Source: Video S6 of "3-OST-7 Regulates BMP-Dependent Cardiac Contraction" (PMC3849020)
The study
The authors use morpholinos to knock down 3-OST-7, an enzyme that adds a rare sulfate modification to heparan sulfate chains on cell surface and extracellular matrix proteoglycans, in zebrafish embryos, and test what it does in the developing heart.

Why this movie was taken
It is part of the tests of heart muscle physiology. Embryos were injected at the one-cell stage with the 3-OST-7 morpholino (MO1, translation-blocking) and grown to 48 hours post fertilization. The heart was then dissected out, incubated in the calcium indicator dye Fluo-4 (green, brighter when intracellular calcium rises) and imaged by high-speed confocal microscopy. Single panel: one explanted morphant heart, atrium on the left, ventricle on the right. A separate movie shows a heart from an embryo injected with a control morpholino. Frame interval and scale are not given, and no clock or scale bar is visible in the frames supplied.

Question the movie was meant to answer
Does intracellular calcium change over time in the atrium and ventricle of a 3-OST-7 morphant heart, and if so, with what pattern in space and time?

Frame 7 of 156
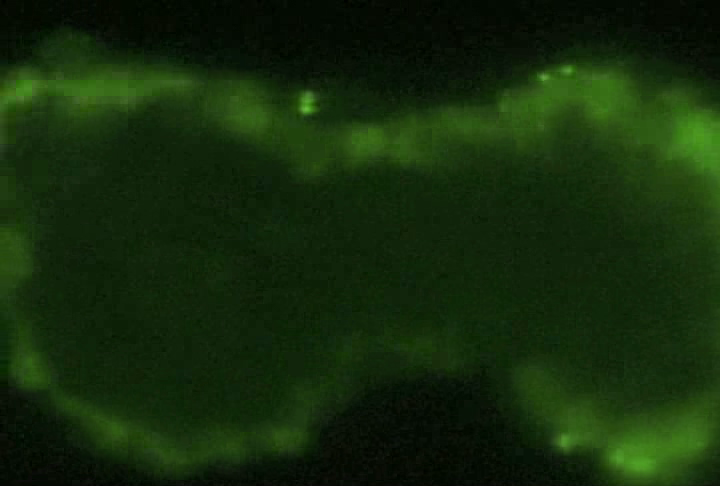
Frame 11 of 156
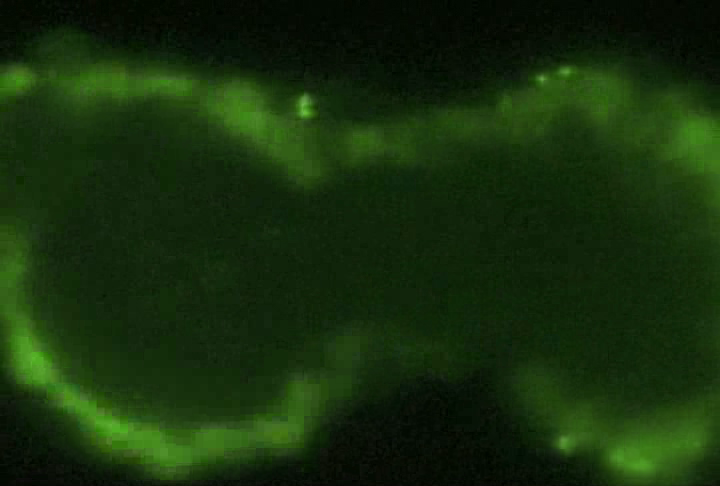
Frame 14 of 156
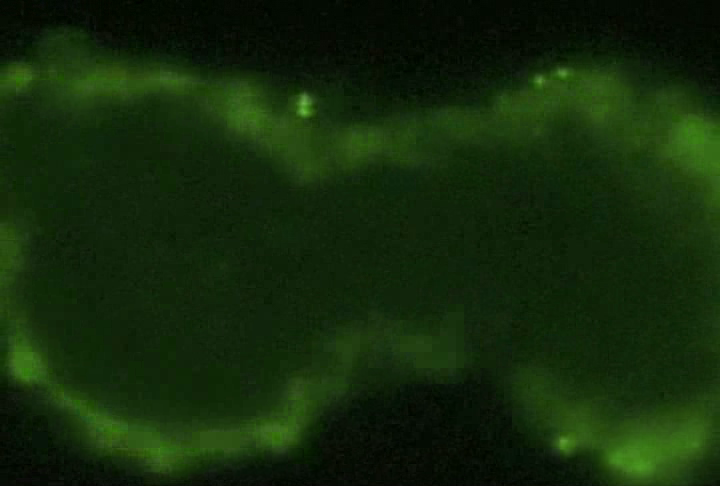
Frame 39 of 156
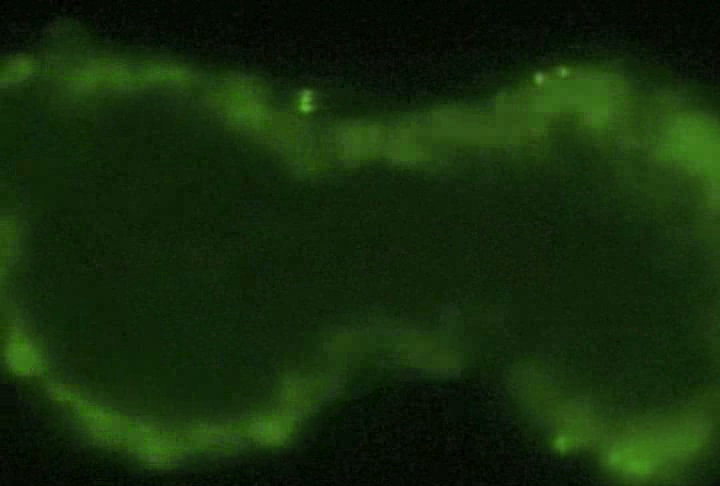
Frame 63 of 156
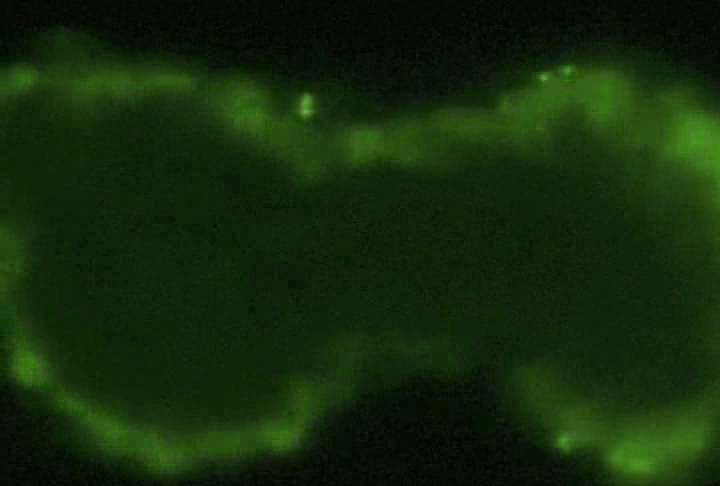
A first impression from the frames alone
Canal cells conduct with recovery-dependent, Wenckebach-like delay and drop three of eleven resolved atrial beats. Atrial waves at frames 20, 55 and 110 reach the canal shoulder, but no distal canal or ventricular rise follows. Conducted beats show growing atrium-to-ventricle delays before two of these drops (about 6, 14, drop; 8, 12, 15, drop), then 7 and 11. The distal canal answers at once after long rest, late after 10-13 frames and not at all within about 9. The background mentions no conduction defect. Decremental conduction is a known property of canal-type myocardium, so the likely reading is cells re-excited before they recover. The knockdown, dissection, dye load or any contraction blocker could have lengthened recovery; one heart cannot separate these.

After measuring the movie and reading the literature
Heart knockdown movie shows skipped beats between chambers
In the one explanted 3-OST-7 knockdown zebrafish heart shown, 3 of 11 atrial beats stop at the canal between the chambers, and the canal answers later the less rest it has had; whether the knockdown causes this is untested.

First, the limits: this is one heart, with no pacing or voltage record, and the only other morphant calcium movie looks 1:1 over about 2.6 cycles. No effect of the knockdown on conduction is shown.

A heartbeat crosses from atrium to ventricle through a ring of slowly conducting muscle, the atrioventricular canal. The movie is offered as evidence that a 3-OST-7 morphant heart has calcium waves like a control. Measured beat by beat, this explant drops beats at that canal.

Twelve atrial waves reach the canal; three of the eleven resolved ones go no further. Failure is all-or-none at one site: columns at x about 364 respond, those beyond about 390 do not. Distal signal rises 11-17 grey levels after the seven conducted beats tested and falls after the three drops. Threshold and region changes leave this intact, so artefact is unlikely.

Delays run 3.2, drop; 0.8, 6.3, drop; 1.1, 3.9, 5.3, drop; 0.6, 2.2 frames. After long rest the front passes smoothly, after 10-13.5 frames it hesitates, at 9.8 or less it stops. A simple recovery rule reproduces the eight canal times to 0.44 frame. This is Wenckebach behaviour, and slow recovery of canal muscle is my preferred reading, about 75%. The mechanism is inferred; calcium is not voltage.

The main rival, about 22%, is a junctional pacemaker partly captured by the atrium. Three results favour it: ventricular beats are regular, short-rest canal intervals cluster at 15.4-17.1 frames, and in the two longest-delay beats of eight the distal canal shows no forward spread. Against it, the canal stays silent for 19.8-22.8 frames around each drop, then fires within 1.1 frames of the next atrial arrival; shuffled independent rhythms do this in 0.06% of trials, and simple pacemaker models fit worse.

The control explant conducts 11 of 11 with steady lag. Knockdown, absent contraction, dissection and dye cannot be separated.

The paper does not report this. It calls conduction normal and plots three beats per chamber at equal rates and single-cycle maps; those equal rates do not match this movie. Spread of bmp4 and versican gives a possible route, but tbx2b stays restricted. One morphant ventricle at 2829 ms is missing from a printed mean, perhaps a typing error.

The kind of event is known: Chi and colleagues saw intermittent block just beyond the canal in non-contracting sih hearts and AV block at 48 hpf in hob mutants. What remains new is a rest-dependent delay series in this one morphant explant.

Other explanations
1) Junctional or ventricular escape rhythm with partial atrial capture or reset, about 22%. For: ventricular intervals are regular (18.15 +/- 0.9 frames); atrium-to-ventricle timing alone cannot exclude dissociation; short-rest canal intervals are nearly constant; the two longest-delay beats show no forward spread; the zebrafish canal can be a secondary pacemaker. Against: canal intervals of 19.8-22.8 frames span each of 3 drops and end 0.6-1.1 frames after the next atrial arrival; the canal leads the ventricle 8 of 8 times (lag-range test p=0.03, weak); worse model fits. A more flexible modulated focus is not excluded; pacing would settle it.
2) Motion, focus, bleaching or compression artefact, about 2%. Against: transients of 11-17 grey levels or none, neighbouring columns disagree, several thresholds agree.
3) Failure unrelated to rest, about 1%. Against: drops at 9.8 or less, conducted at 10.1 or more; small n.
Separate from mechanism, block caused by 3-OST-7 loss: untested. S8 (1:1) and Fig 2H,J (equal rates) show it is not constant in morphants. Lack of contraction is a known setting for intermittent block, but Fig 1J shows only about half of morphants have a non-contracting ventricle, and contraction in this explant is not documented.

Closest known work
PMC2430899 (Chi 2008; passages read): nearest. Non-contracting sih (tnnt2) zebrafish show intermittent AV block in the ventricle just beyond the canal at 100 hpf, with similar conduction patterns in weakly contracting mutants; hob/tcf2 mutants show AV block at 48 hpf; normal AV delay arises at 36-48 hpf. Same: calcium mapping, intermittent block near the canal. Left as new: a beat-by-beat series in a 3-OST-7 morphant explant at 48 hpf, in which delay and failure depend on rest.
PMC8558220 (passages read): canal has slow-conducting, secondary-pacemaker properties; no 3-OST-7 block in passages read.
PMC10969970 (passages read): 2:1 AV block in isolated adult popdc1 hearts (60.5%) and wild-type hearts (20%) under pacing or isoproterenol; excised hearts can block without mutation. Different age and gene.
PMC4161048 (passages read): AV delay visible by 54 hpf; no AV block found.
PMC11604727 (search opening only): group beating first shown in isolated frog heart, 1873.
PMC3849020: source paper, opened.

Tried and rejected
Atrium-to-ventricle timing alone as proof of Wenckebach: rejected, a regular independent ventricle gives similar growing delays. Rank correlation alone: rejected as partly arithmetic. Forward spread in every conducted beat as proof: came out against in 2 of 8 beats. Focus-with-capture models: worse fit (1.85 without reset, 5.3 with reset, against 0.44) but too simple to exclude the class. Comparing absolute rates of S5 and S6: rejected, frame intervals not given. AV lag in S7/S8 as a group test: rejected, colour maps saturate and focus differs. Searches for 3-O-sulfation with AV conduction, and for zebrafish Wenckebach, gave no match, which does not prove absence.

